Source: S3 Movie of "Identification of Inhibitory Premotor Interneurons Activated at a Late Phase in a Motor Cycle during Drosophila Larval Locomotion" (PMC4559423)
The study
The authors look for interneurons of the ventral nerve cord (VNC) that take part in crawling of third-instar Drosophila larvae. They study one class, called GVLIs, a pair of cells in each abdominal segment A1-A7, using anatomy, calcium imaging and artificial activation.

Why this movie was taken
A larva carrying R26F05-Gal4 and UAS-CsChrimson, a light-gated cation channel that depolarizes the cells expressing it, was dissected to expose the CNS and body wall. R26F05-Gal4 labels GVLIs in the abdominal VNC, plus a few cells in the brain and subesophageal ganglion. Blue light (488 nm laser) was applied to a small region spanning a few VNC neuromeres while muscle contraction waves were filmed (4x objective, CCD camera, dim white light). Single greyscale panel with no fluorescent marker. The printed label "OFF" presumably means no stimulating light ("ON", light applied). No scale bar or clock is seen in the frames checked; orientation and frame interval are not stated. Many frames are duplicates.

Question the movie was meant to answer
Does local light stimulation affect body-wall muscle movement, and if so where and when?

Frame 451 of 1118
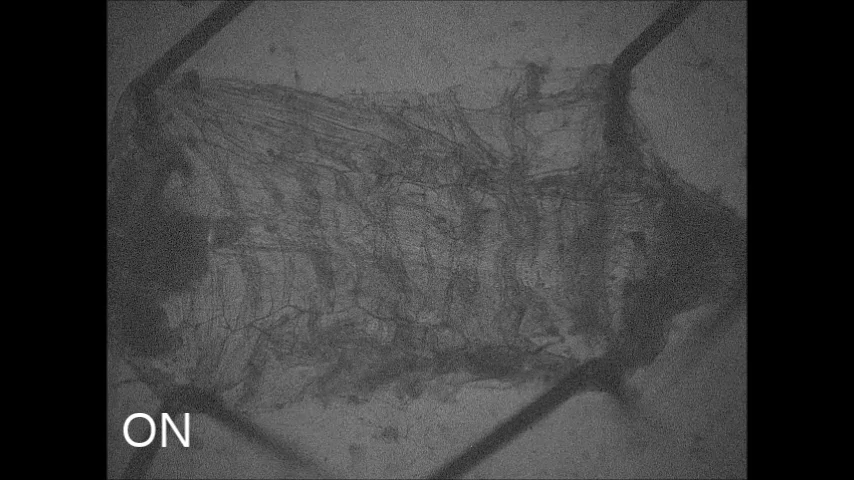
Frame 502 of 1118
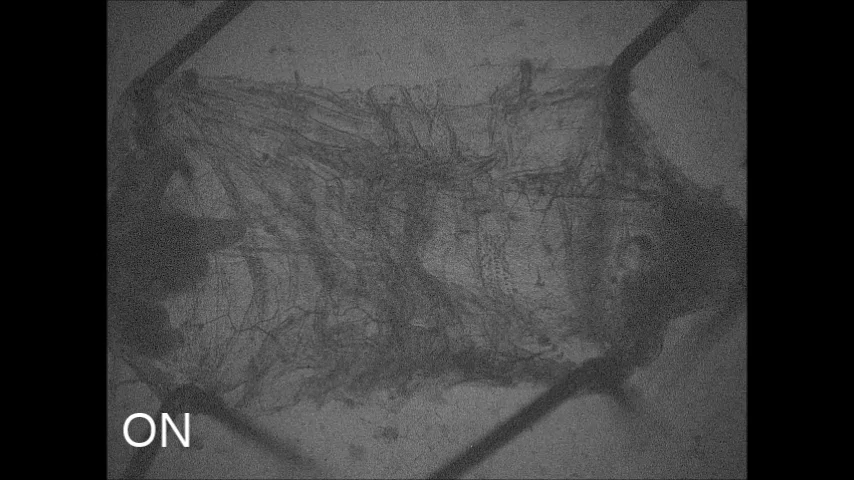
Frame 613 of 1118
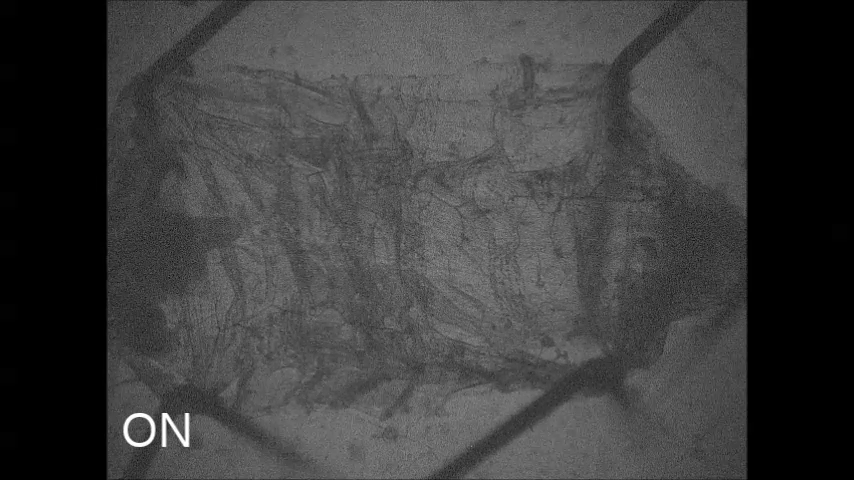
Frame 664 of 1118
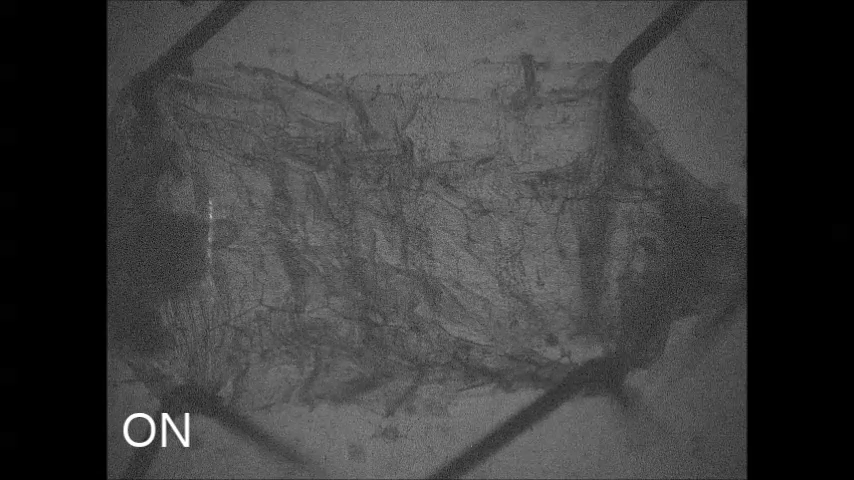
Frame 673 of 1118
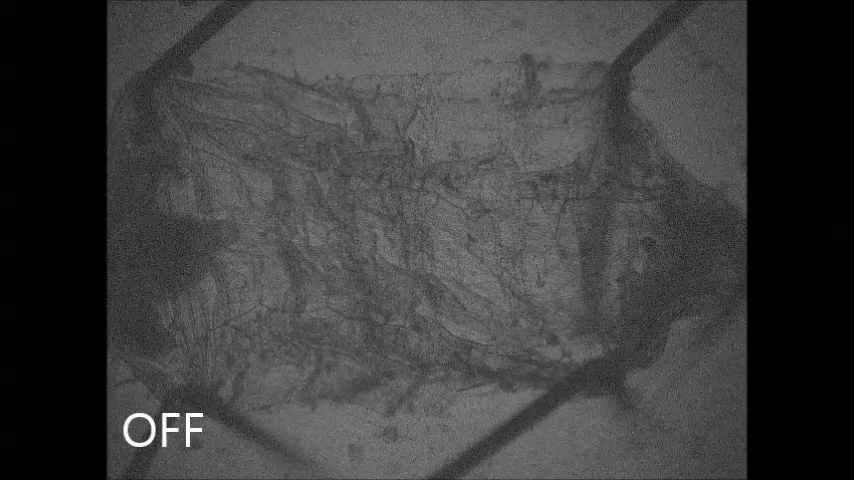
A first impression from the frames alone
Stalled muscles stay shortened longer under light than the same muscles do in an unlit wave. Seen: the middle wall is densely bunched by about 511, is still bunched at 543 and 574, and has only begun to open at 606-638. In the unlit waves the same stretch is dense for a much shorter time (near 79 but largely open by 96-109; near 949-957 but open by 985). Inference: this fits poorly with a simple reading that light ends motor bursts early everywhere. The lit neuromeres may refuse the handover, while the segment just behind keeps firing because its normal stop signal depends on the next segment becoming active. Burst ending would then be tied to successful propagation, perhaps through feedback from the neighbour ahead. Per the notes, the companion recording keeps its stalled muscles bunched past light-off, which fits this reading better than fast GVLI-driven relaxation. Slow passive recoil is an alternative.

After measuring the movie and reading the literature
Stalled larval segment stays contracted about four times longer
In one filmed fly larva, the body segment where a crawling wave was stalled by lighting a few nerve-cord segments stayed shortened about four times longer than in two unlit waves, and a second larva shows it less exactly, but the films cannot tell whether its nerves kept firing or nothing ahead pulled it open.

Crawling in a fly larva is a wave of shortening from tail to head. Here a few nerve-cord segments were lit to activate GVLIs, inhibitory interneurons thought to end motor bursts. The first reader noticed that the segment where the wave stalled stayed bunched longer than in unlit waves. First, the limits: neither movie records motor neurons or force, no local-light control movie exists, and each larva gives one lit wave.

The observation is real in the main movie. The stalled segment spent 162 frames below 60% of resting length, against 34 in each of two unlit waves. A second method, optical flow restarted for each wave, gave 180 frames below 70% against 32 and 44. Shortening took a similar time; re-opening took 142 frames instead of about 20. The segment ahead reached only 0.67 of rest instead of 0.2-0.3, and the tissue behind re-opened at normal speed. Tissue darkness shows only a 2-fold difference. The second larva agrees in direction, 2- to 4-fold depending on method, with weak point matching.

Some results count against a simple light effect. The lit wave was slow from its start, before the first laser mark. In S2 one stretch stayed short for 248 frames in an unlit wave until a sudden release. Holding is thus something this preparation can do without light.

What does it mean? The stalled segment began to open at about frame 543-560, just as the segment ahead shortened a little more, and anterior belts crept forward until about 720. The body stayed displaced about 90 frames after light-off, then recoiled within about 50-60 frames, so slow passive recoil alone is a poor explanation. I infer that re-lengthening depends on contraction ahead. This may be neural, through a missing stop signal, or mechanical, because in a pinned body each segment is pulled open by the next. Muscle length cannot separate these, so 'keeps firing' is untested.

The paper reports the arrest and its Fig 5B shows the held zone, without measuring contraction time in lit waves. Its own model already has GVLIs reporting successful propagation to posterior segments. The nearest experiment, focal motor-neuron silencing, also stalls the wave (PMC3247229); coupling of termination to the next segment was proposed in PMC4829418. What is left is one clean duration measurement of a largely expected effect. The deciding test is motor-neuron recording in the stalled segment while only the next neuromere is lit.

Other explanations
1. Mechanical antagonism: in a pinned body a segment is stretched when the next one contracts, so with weak contraction ahead it stays short even if its firing falls. For: simultaneous length exchange of B2-B3 and B1-B2. Against: elongated posterior tissue should pull back, yet displacement was held for about 250 frames, so tension persisted somewhere. About 40%.
2. Prolonged motor firing from loss of a stop signal (first reader). For: the hold; normal opening of the tissue behind. Against: no neural recording; the segment lengthens during much of the lit period. About 30%; may coexist with 1.
3. A slow wave or ordinary hold, unrelated to light. For: the posterior crossing began before light and its contraction phase was 2-3 times longer; S2 shows a 248-frame hold in an unlit wave. Against: opening behind the stall was normal and the main movie's two unlit waves show no such hold in B2-B3. About 15%.
4. Slow passive recoil alone: about 10%. The same tissue recoils in about 50-60 frames after 755, though unlit opening is helped by contraction ahead and is not a pure passive control.
5. Tracking artefact: under 5% in the main movie (belts and restarted flow agree); more possible for S2 fold-changes.

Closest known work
Nearest: PMC3247229 (Inada 2011; opened in part, text only). Focal silencing of A2 motor neurons stops the wave at A3 and it resumes at A2 after light. Same: stall at an inhibited segment in a dissected larva. Differs: direct motor silencing; passages read do not say A3 contraction is prolonged. Its Fig 7 marks contraction durations for A2-A5, which I could not view, so prolongation may already be drawn there.
PMC4829418 (Fushiki 2016; opened in part): local GDL activation at the front halts the wave; states that contraction termination is coupled with activity enabling the next segment. It saw no GVLI (A08a) to motor neuron synapses. Differs: neuron class; no stall duration in passages read.
PMC8134441 (Canon, 2021; opened in part): suppressing Canon neurons prolongs contraction, in backward waves; GVLIs are downstream. Differs: direction, loss of function.
PMC3616270 (2013; opened in part): model in which neighbour inhibition terminates the previously active segment.
PMC9199175 (opened in part): body viscoelasticity.
Left as new: only the measured duration under local GVLI-line activation.

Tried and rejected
Automatic 1D belt tracking jumped between belts; replaced by anchored tracking. Whole-movie flow drifted in the main movie; restarted flow was used as the check. Jerks locked to laser marks were only about 0.01-0.02 px/frame and are not claimed. Printed-label detection was noisy in S2, so laser marks were used too. Frame rate is not stated; about 30 per second is inferred from Fig 5 seconds against S2, so results are in frames.

